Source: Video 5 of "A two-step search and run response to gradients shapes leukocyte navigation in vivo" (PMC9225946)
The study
The authors make small two-photon laser wounds in living, anaesthetised zebrafish larvae, film neutrophils before and after, and test what actin dynamics and contractility do in the response to newly formed gradients.

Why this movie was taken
To check observations made with one actin probe using a second one. Tg(mpx:Lifeact-Ruby) larva, about 3 days old, injected with a Tol2(mpx:GFP-UtrCH) plasmid, so expression of the second probe is transient. Left panel: Lifeact-Ruby, labels all F-actin in neutrophils. Right panel: GFP-UtrCH, labels a subset of stable actin networks; same field. Both are shown in grey. The line separates the caudal hematopoietic tissue (CHT) from the ventral fin (VF), as labelled. The larva is in 30 nM LTB4, which draws neutrophils into the fin, and is then laser wounded; the exact wounding time in the movie is not stated. White arrow: neutrophil to follow; red/green arrows: high Lifeact/UtrCH signal. Two-photon projections every 20 s, clock 00:00 to 16:40 (min:s); some frames are repeated. Scale bar 20 µm.

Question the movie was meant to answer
How are the two actin probes distributed within a migrating neutrophil, and does either distribution change over time, before and after wounding?

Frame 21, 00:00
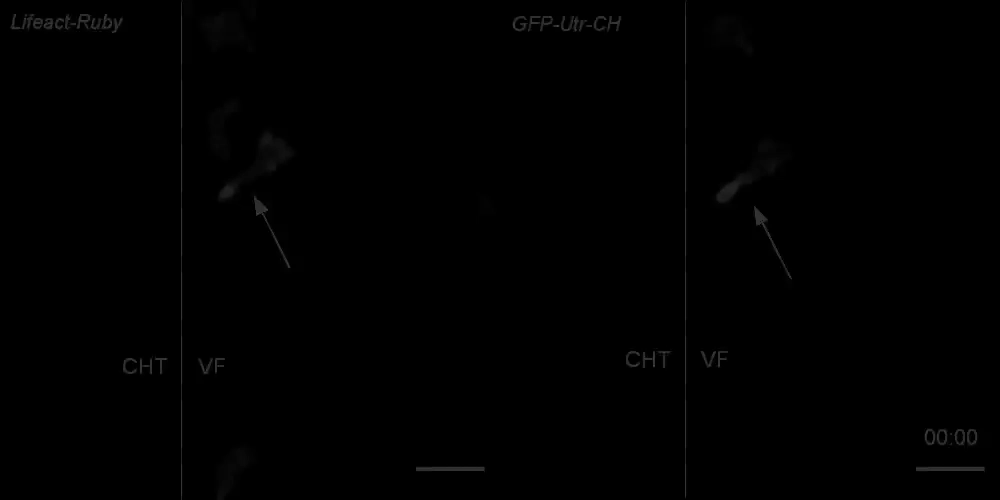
Neutrophils have entered the ventral fin, a thin fold of tissue beside their reservoir in the caudal hematopoietic tissue, because bath LTB4 activates them through its G-protein-coupled receptor and draws them out. In other migrating neutrophils, Rac and Arp2/3 build short-lived branched actin that pushes the front forward, while RhoA and myosin II contract a more stable actin cortex at the rear. A laser wound will add a new, local attractant source, testing whether and how the cell rearranges these networks. Lifeact reports total F-actin and UtrCH the stable subset, so comparing them separates the two pools.

The followed neutrophil is already polarised, with a broad, lobed end deeper in the fin and a narrow neck leading to a compact tail near the CHT boundary. Its shape suggests migration away from the CHT, though one frame cannot show direction. Lifeact marks both the tail and the broad end, whereas UtrCH is concentrated in the tail and faint in the lobes, so stable actin is probably held in a contractile rear and the front is made of more dynamic filaments. The curved neighbour and the lowest cell show Lifeact without detectable UtrCH, as expected from mosaic plasmid expression. Nothing here shows a wound response.

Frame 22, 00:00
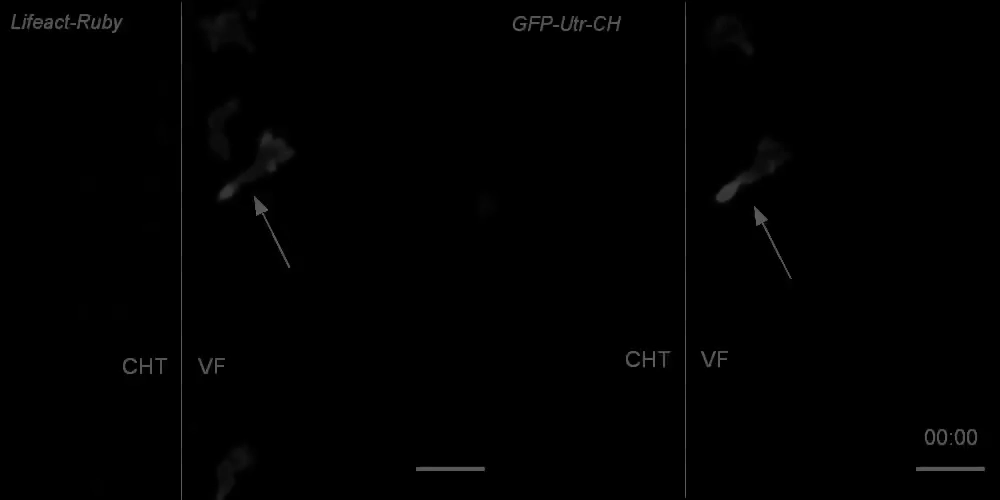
The neutrophils have not moved or reorganised their actin, because this is the same 00:00 time point shown again. Both probes look brighter only because the whole picture is fading in, labels included, so this is not new actin assembly or probe expression.

The repeat supports the earlier reading of the followed cell. Lifeact marks the compact tail and several patches in the broad lobed end, while UtrCH is strongest in the tail, extends into the neck and is weak in the lobes. That fits a stable, probably contractile rear behind a more dynamic front, although direction of travel is still untested.

The uppermost neutrophil also carries UtrCH, so it is a second double-labelled cell, while the curved neighbour and the lowest cell still show only Lifeact. Nothing here bears on the wound response.

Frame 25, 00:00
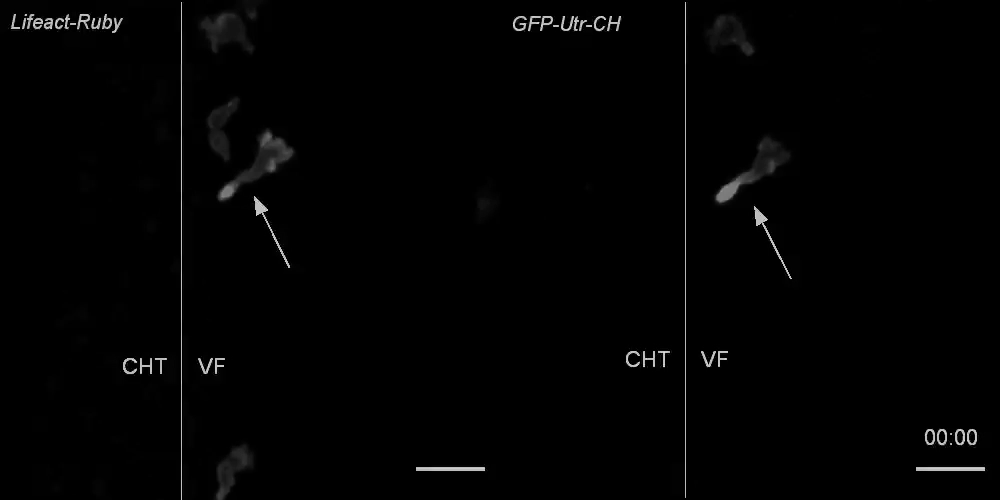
The neutrophils have not changed: the clock is still at 00:00, and the rise in both probes is the end of the fade-in, so it reports no actin assembly.

At full brightness, the followed cell still holds its densest UtrCH in the compact tail, tapering through the neck, while Lifeact marks both the tail and the lobed end. This is the baseline against which a later shift of stable actin can be judged.

The curved neighbour now resolves as two bulges joined by a waist, with Lifeact strongest along its edges, as expected of a cortical actin shell. It could be one cell squeezing through a tight space or two touching cells. The uppermost neutrophil is broad and irregular, and its UtrCH is somewhat stronger in a small knob on the side facing deeper into the fin. If that knob is a rear, this cell is oriented differently from the followed one, but only movement can show that.

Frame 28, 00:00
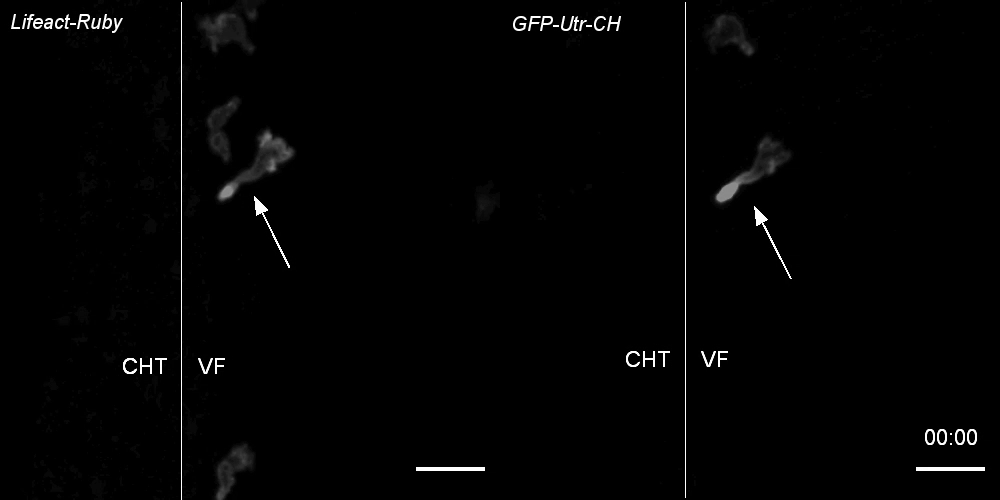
The neutrophils have still not moved or rearranged their actin. The clock remains at 00:00, every cell keeps its outline, and the last rise in brightness is the fade-in finishing, so my earlier "full brightness" came slightly early.

The completed baseline adds one detail about the followed cell. Its brightest Lifeact is confined to the compact tail tip, whereas strong UtrCH reaches further forward, toward the neck. Stable actin therefore probably forms a rear cap that grades into the neck cortex, a layout suited to squeezing the cell body forward. Differences in probe expression or display contrast could exaggerate this, so the pattern within each probe matters more than their relative brightness. At the opposite end, Lifeact is concentrated in several separate lobes, perhaps competing protrusions rather than one settled leading edge. Direction of travel and any wound response remain untested.

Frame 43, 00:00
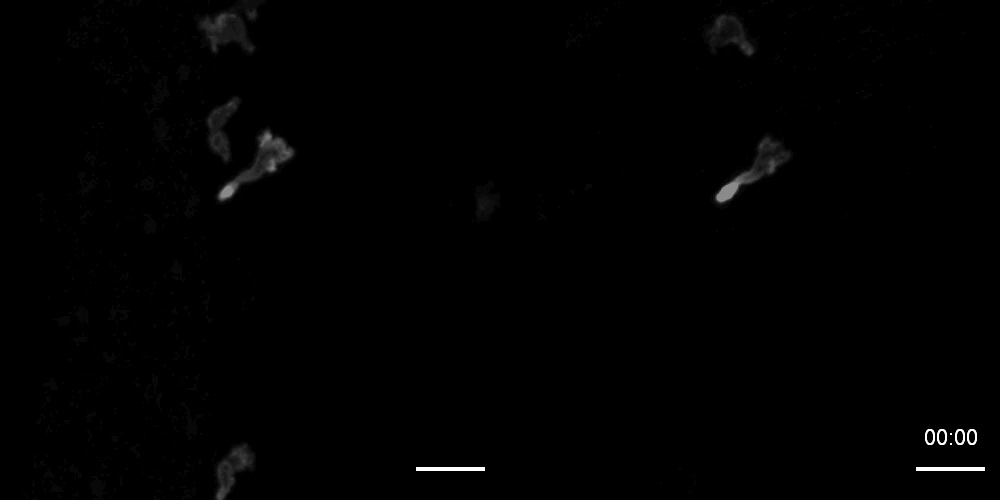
The neutrophils have not moved or redistributed either actin probe. The clock is still at 00:00 and only the labels, boundary line and arrows have gone, so this remains the starting state.

In the followed cell, UtrCH also faintly outlines the lobed end, with a slightly brighter patch on one flank, so the stable pool is strongly biased to the tail but not exclusive to it. That patch could be a little cortical actin persisting at the base of a lobe, or simply thicker cell overlapping in the projection. The UtrCH tail looks uniformly bright, probably because the display is saturated there. This weakens my earlier point that stable actin reaches further forward than the brightest Lifeact, since clipping could make the tail cap look longer and more even than it is. The front-to-rear difference itself still holds.

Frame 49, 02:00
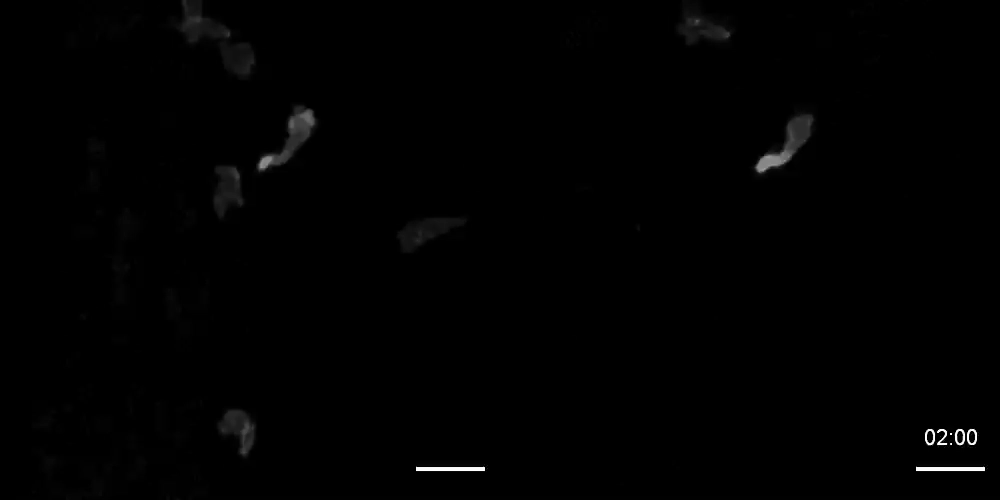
The followed neutrophil is migrating deeper into the fin, confirming that the lobed end leads and the UtrCH-rich tail trails. During the first minute its lobes give way to one longer extension; in the second, the tail catches up while the front bends onto a new heading. The tail travels roughly 14 µm in two minutes. Branched actin probably drives the extension and actomyosin contraction the retraction, although myosin is not labelled. UtrCH stays concentrated in the tail as the cell turns, so stable actin is maintained as the rear moves, while Lifeact remains strong at both ends.

The curved neighbour travels as one cell, briefly meeting this tail before moving along the CHT boundary. The uppermost double-labelled cell shifts toward the CHT with its UtrCH knob trailing, supporting its identity as a rear. A Lifeact-only cell separates nearby, and another deep in the fin heads toward the CHT. These divergent paths fit LTB4-stimulated motility without a shared local target; no wound response is evident.

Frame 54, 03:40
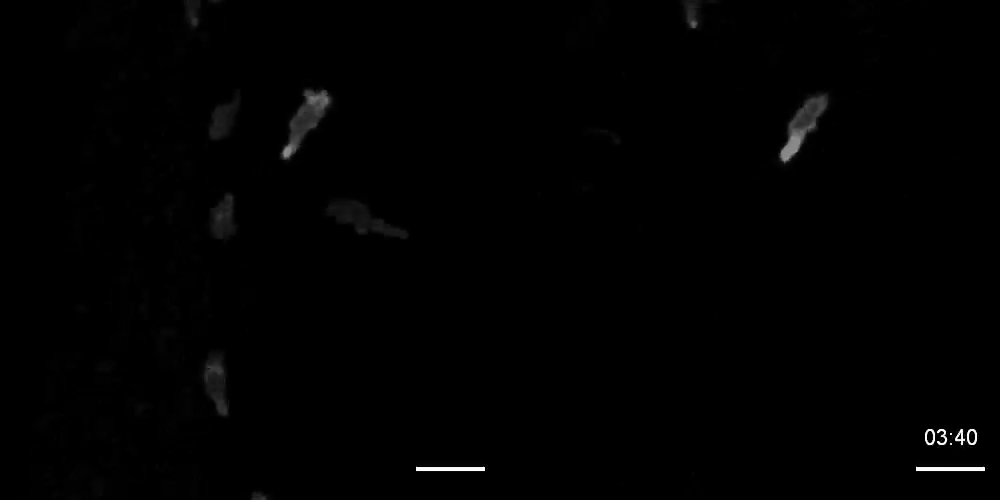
The followed neutrophil is straightening behind its new front and advancing more slowly, its tail covering about 7 µm in 100 s, roughly two thirds of its earlier pace. Its front first splits into several Lifeact-rich lobes, then consolidates into one end as the bent neck thickens and straightens. Competing actin-driven protrusions probably slow net progress until one dominates. Lifeact stays high at both ends, whereas UtrCH remains strongest in the tail and fades forward, so the stable rear persists while the front remodels.

The Lifeact-only neutrophil deeper in the fin shows this competition more clearly: it forks into two protrusions, withdraws one within about a minute and follows the other, advancing about 20 µm toward the CHT. The uppermost cell's UtrCH-rich knob is pulled in behind the body as it leaves view, further supporting a contractile rear.

Several neutrophils patrol along the CHT boundary from opposite directions, but the followed cell keeps heading into the fin, so no common target or wound response is evident.

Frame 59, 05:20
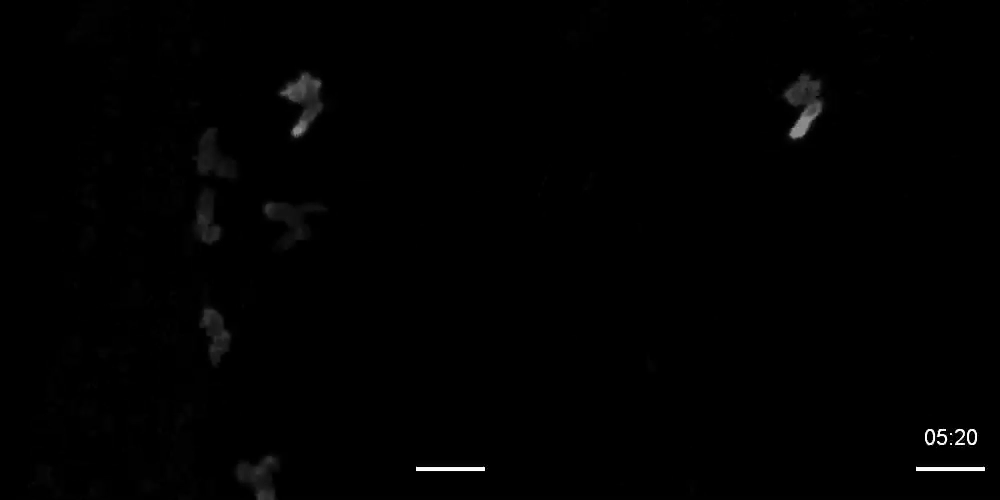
The followed neutrophil is turning: its front splits again, and the lobe facing the CHT wins, giving the cell a sharp elbow. The tail creeps about 3 µm in the first minute, then covers roughly 4 µm in the last 40 s, so it quickens modestly while the front is remodelled. Lifeact fills the broad, pointed new front as well as the tail tip, while UtrCH remains concentrated in the tail. The stable, probably contractile rear therefore survives while dynamic actin steers; there is no redistribution yet.

The Lifeact-only fin neutrophil advances about 18 µm toward the CHT, then forks into two protrusions. Along the boundary, the upper cell moves toward its neighbour as a lower one approaches from the other side. The middle cell extends away from the upper one, rounds up, then reaches back.

My earlier statement that the followed cell keeps heading into the fin no longer holds. Several paths now lead toward the boundary, perhaps an early shared cue, but traffic there was already two-way and no wound is visible.

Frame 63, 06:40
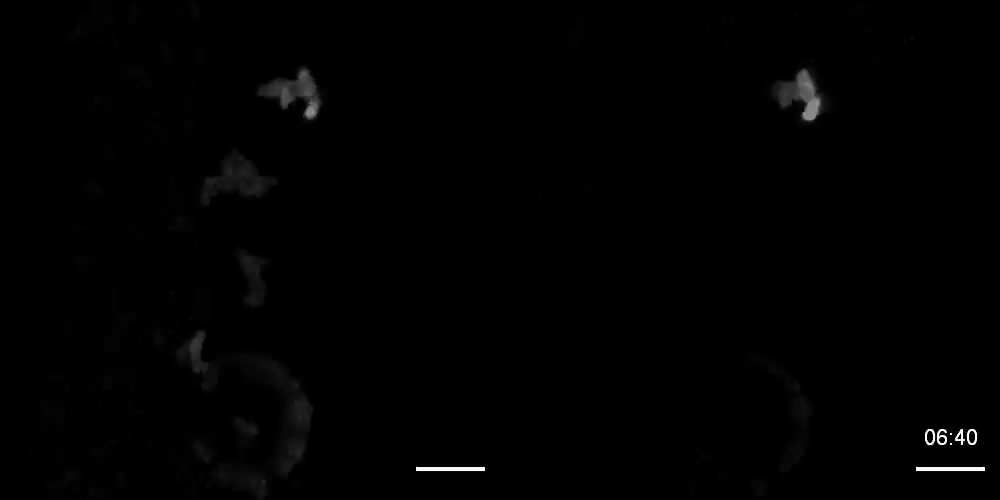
The fin has now been wounded: a broken ring about 33 µm across appears beside the CHT boundary between 06:20 and 06:40. It shows in both panels, so it is probably laser-damaged, autofluorescent tissue rather than neutrophil actin. The lowest neutrophil lay there just before; only a small Lifeact patch remains inside, possibly that cell or its remnant.

The earlier paths toward the boundary therefore cannot be a response to this wound, correcting my suggestion of an early shared cue. The Lifeact-only fin cell had already withdrawn one protrusion and turned this way, and its rear then retracts quickly. The two upper boundary cells meet by 05:40 and spread into the fin as one inseparable outline.

The followed cell shortens its tail while its CHT-facing lobe extends about 5 µm in the last 20 s. UtrCH remains dense in the tail but also brightens in the side lobe and stays weak in the front. Stable actin may be spreading into a losing protrusion, though compaction could do the same. This is too early to attribute to wound signals.

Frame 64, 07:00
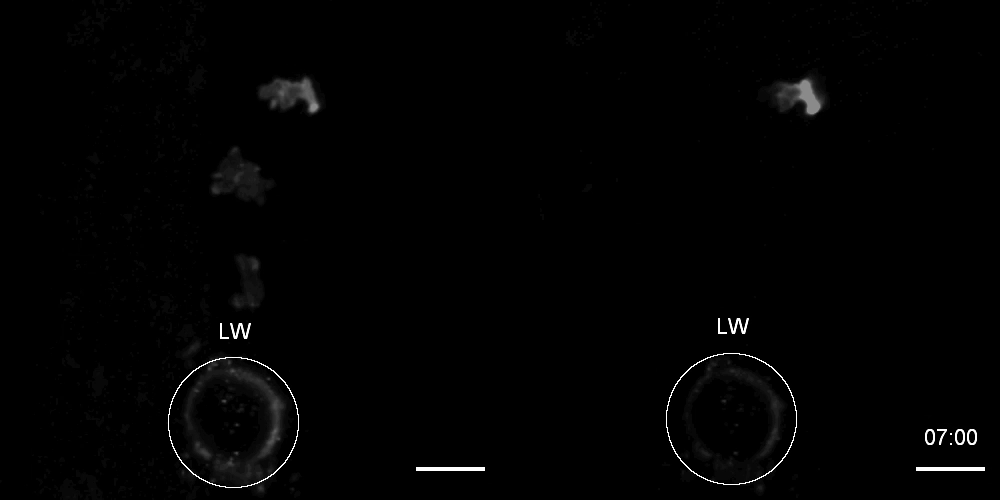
The annotation now marks the laser wound (LW), and nearby neutrophils have not yet visibly moved toward it. The damaged rim is a complete ring, about 27 µm across versus 33 µm for the broken one. The tissue may have relaxed after the laser's mechanical insult, but a pause in acquisition around wounding could contribute. Both panels show the ring, consistent with autofluorescent damage. The small Lifeact patch inside has given way to scattered specks, and a brighter Lifeact cell on the CHT side of the rim has nearly vanished. Lysis, bleaching or movement out of the imaged depth are all possible.

In the followed cell, UtrCH now joins the tail and former side lobe into one dense bar, so that lobe was probably absorbed into the contractile rear. The front stays UtrCH-poor, Lifeact-rich and ruffled, and does not advance. The nearest Lifeact-only cell forms two small knobs on its wound-facing end without net progress, possibly early gradient sensing but equally routine protrusion.

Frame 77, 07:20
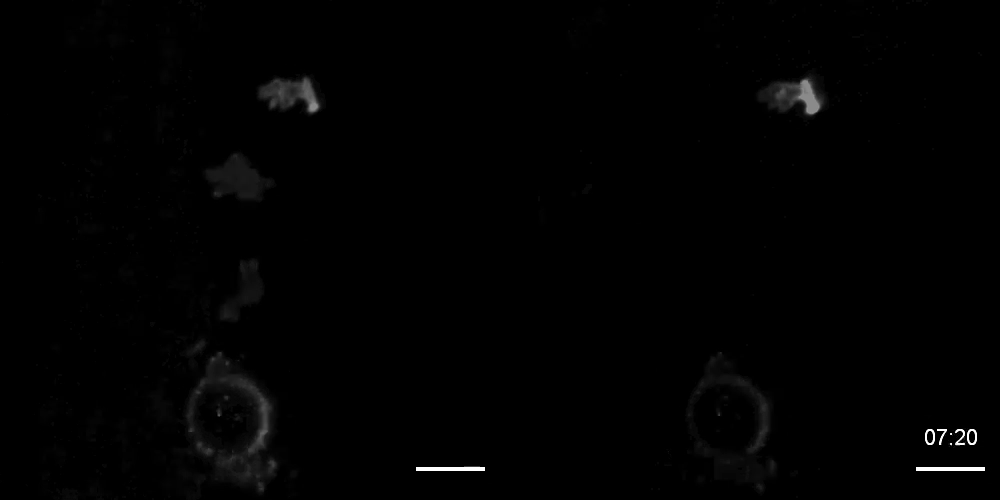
The damaged tissue is closing inward: the rim shrinks from about 27 to 23 µm across in 20 s, mostly because its fin-facing side moves in, while the CHT-facing side barely shifts. This continues the narrowing seen after wounding, so a pause in acquisition no longer explains all of it. Elastic recoil or contraction of surrounding epithelium is plausible, though neither is labelled. Faint material outside the rim, seen in both panels, is probably damaged tissue or debris.

The nearest Lifeact-only neutrophil resolves its two knobs into one protrusion. The CHT-side knob extends about 4 µm toward the wound, the other is absorbed, and the rear draws in slightly. This is the first movement consistent with sensing a wound gradient, but one step of protrusion competition cannot prove it.

The followed cell, farther away, has not advanced: UtrCH still fills the rear bar and is weak in the lobed, Lifeact-rich front. Its stable actin has therefore not yet visibly redistributed in response to the wound.

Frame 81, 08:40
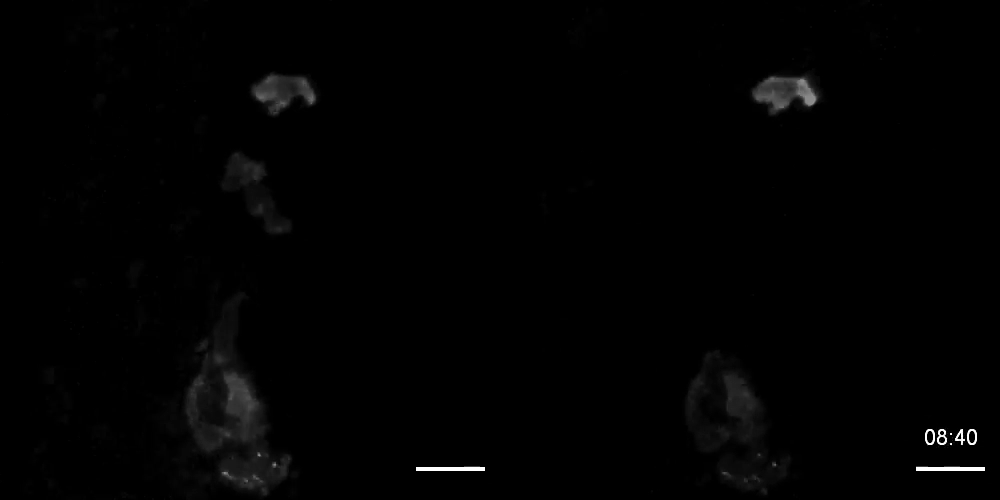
The followed neutrophil is redistributing both actin pools about two minutes after wounding, the first clear change. The Lifeact-bright rear tip, intact until 07:40, fades from 08:00 and by 08:40 has lost about a third of its signal. The front margin brightens, so total F-actin is now slightly biased to the front. Total Lifeact in the cell and its brightness in the paired neighbours stay nearly constant, so this is redistribution rather than bleaching. The densest UtrCH area in the rear shrinks by about 40% while UtrCH rises through the body and front, leaving a modest rear bias. Saturation hides how far the rear peak itself falls. The front gains only about 3 µm, so the cell is probably relaxing its contractile rear and building actin at the front before it reorients. A small projection on the wound-facing side hints at a new direction.

The nearest Lifeact-only neutrophil strengthens the case for wound attraction: its front advances about 13 µm and reaches the wound margin by 08:20, drawing its rear into a thin tail. One lobe of the paired boundary cells also extends roughly 10 µm toward the wound and into the fin.

The wound rim narrows further, to about 17 µm by 07:40. By 08:00 material present in both panels, and so probably damaged tissue, fills its fin side; the rim then changes little.

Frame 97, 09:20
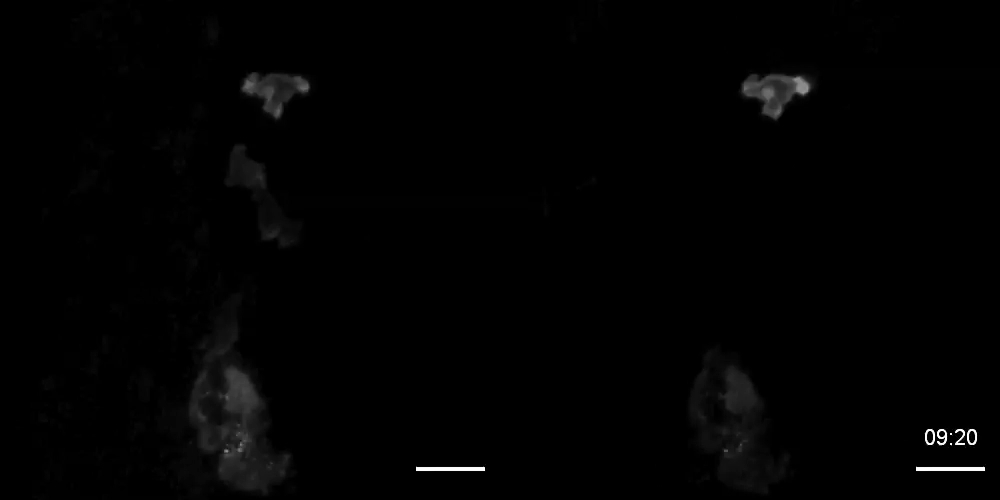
The followed neutrophil keeps its front-rear axis while its two actin pools part company. Its fin-side end draws in about 2 µm and rounds into a compact, UtrCH-bright knob, while its CHT-facing end advances about 3 µm with Lifeact highest at its tip at 09:00. The arrows mark this split: total F-actin peaks in the front, whereas the stable pool peaks in the rear. By 09:20 the Lifeact tip has dimmed to about the level of the rear, which stays far below its brightness before 08:00. The densest UtrCH shrinks to well under half its 07:20 area, so only a small stable, probably contractile rear remains. UtrCH also appears in a spot in the body and moderately in the front, so segregation is incomplete. The wound-facing projection sharpens into a short stalk, so two protrusions may now compete, and commitment to the wound is unproven.

The paired boundary cells pull apart in shape: the lower lobe moves another 4 µm or so toward the wound, the upper draws slightly away, and their junction thins. They could be separating, or one could be stretching. The Lifeact-only cell stays at the wound margin with its tail fading. Bright specks spread to the wound's lower rim in both panels, consistent with autofluorescent debris.

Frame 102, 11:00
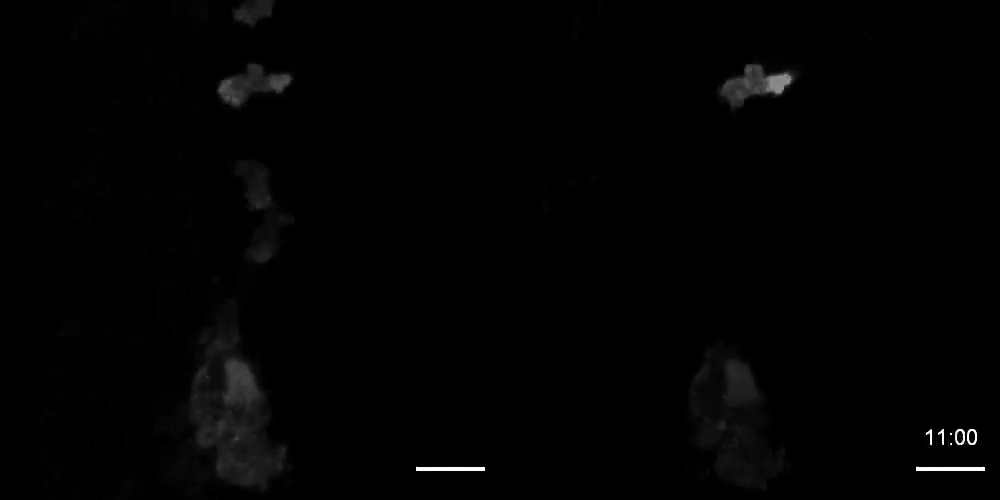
The followed neutrophil has rebuilt a sharply polarised stable-actin network about four minutes after wounding, without yet rebuilding the Lifeact-bright rear it had before. By 10:00 its wound-facing stalk shrinks to a UtrCH-bright knob. By 10:20 this merges with the body spot and fin-side end, and by 10:40 UtrCH forms a dense rear block with an abrupt border against a dimmer front. Total UtrCH hardly changes as the dense area more than doubles, so existing signal is being concentrated, by transport or local compaction. Lifeact in that block stays at little more than half its level at wounding and no brighter than the front, so the stable network re-forms first and total F-actin lags. The stalk was therefore a losing protrusion, not the new direction I suggested. A lobe facing away from the wound also grows, then stalls, while the CHT-side front advances about 7 µm overall and bends toward the wound by 11:00. Gradient bias is plausible, but one bend cannot prove it.

The paired outline narrows to a thin bridge and is probably two cells. From 10:40 the lower extends about 4 µm toward the wound, and the upper draws its rear in after it. A Lifeact-only neutrophil enters along the boundary, also heading woundward. Wound specks fade in both panels.

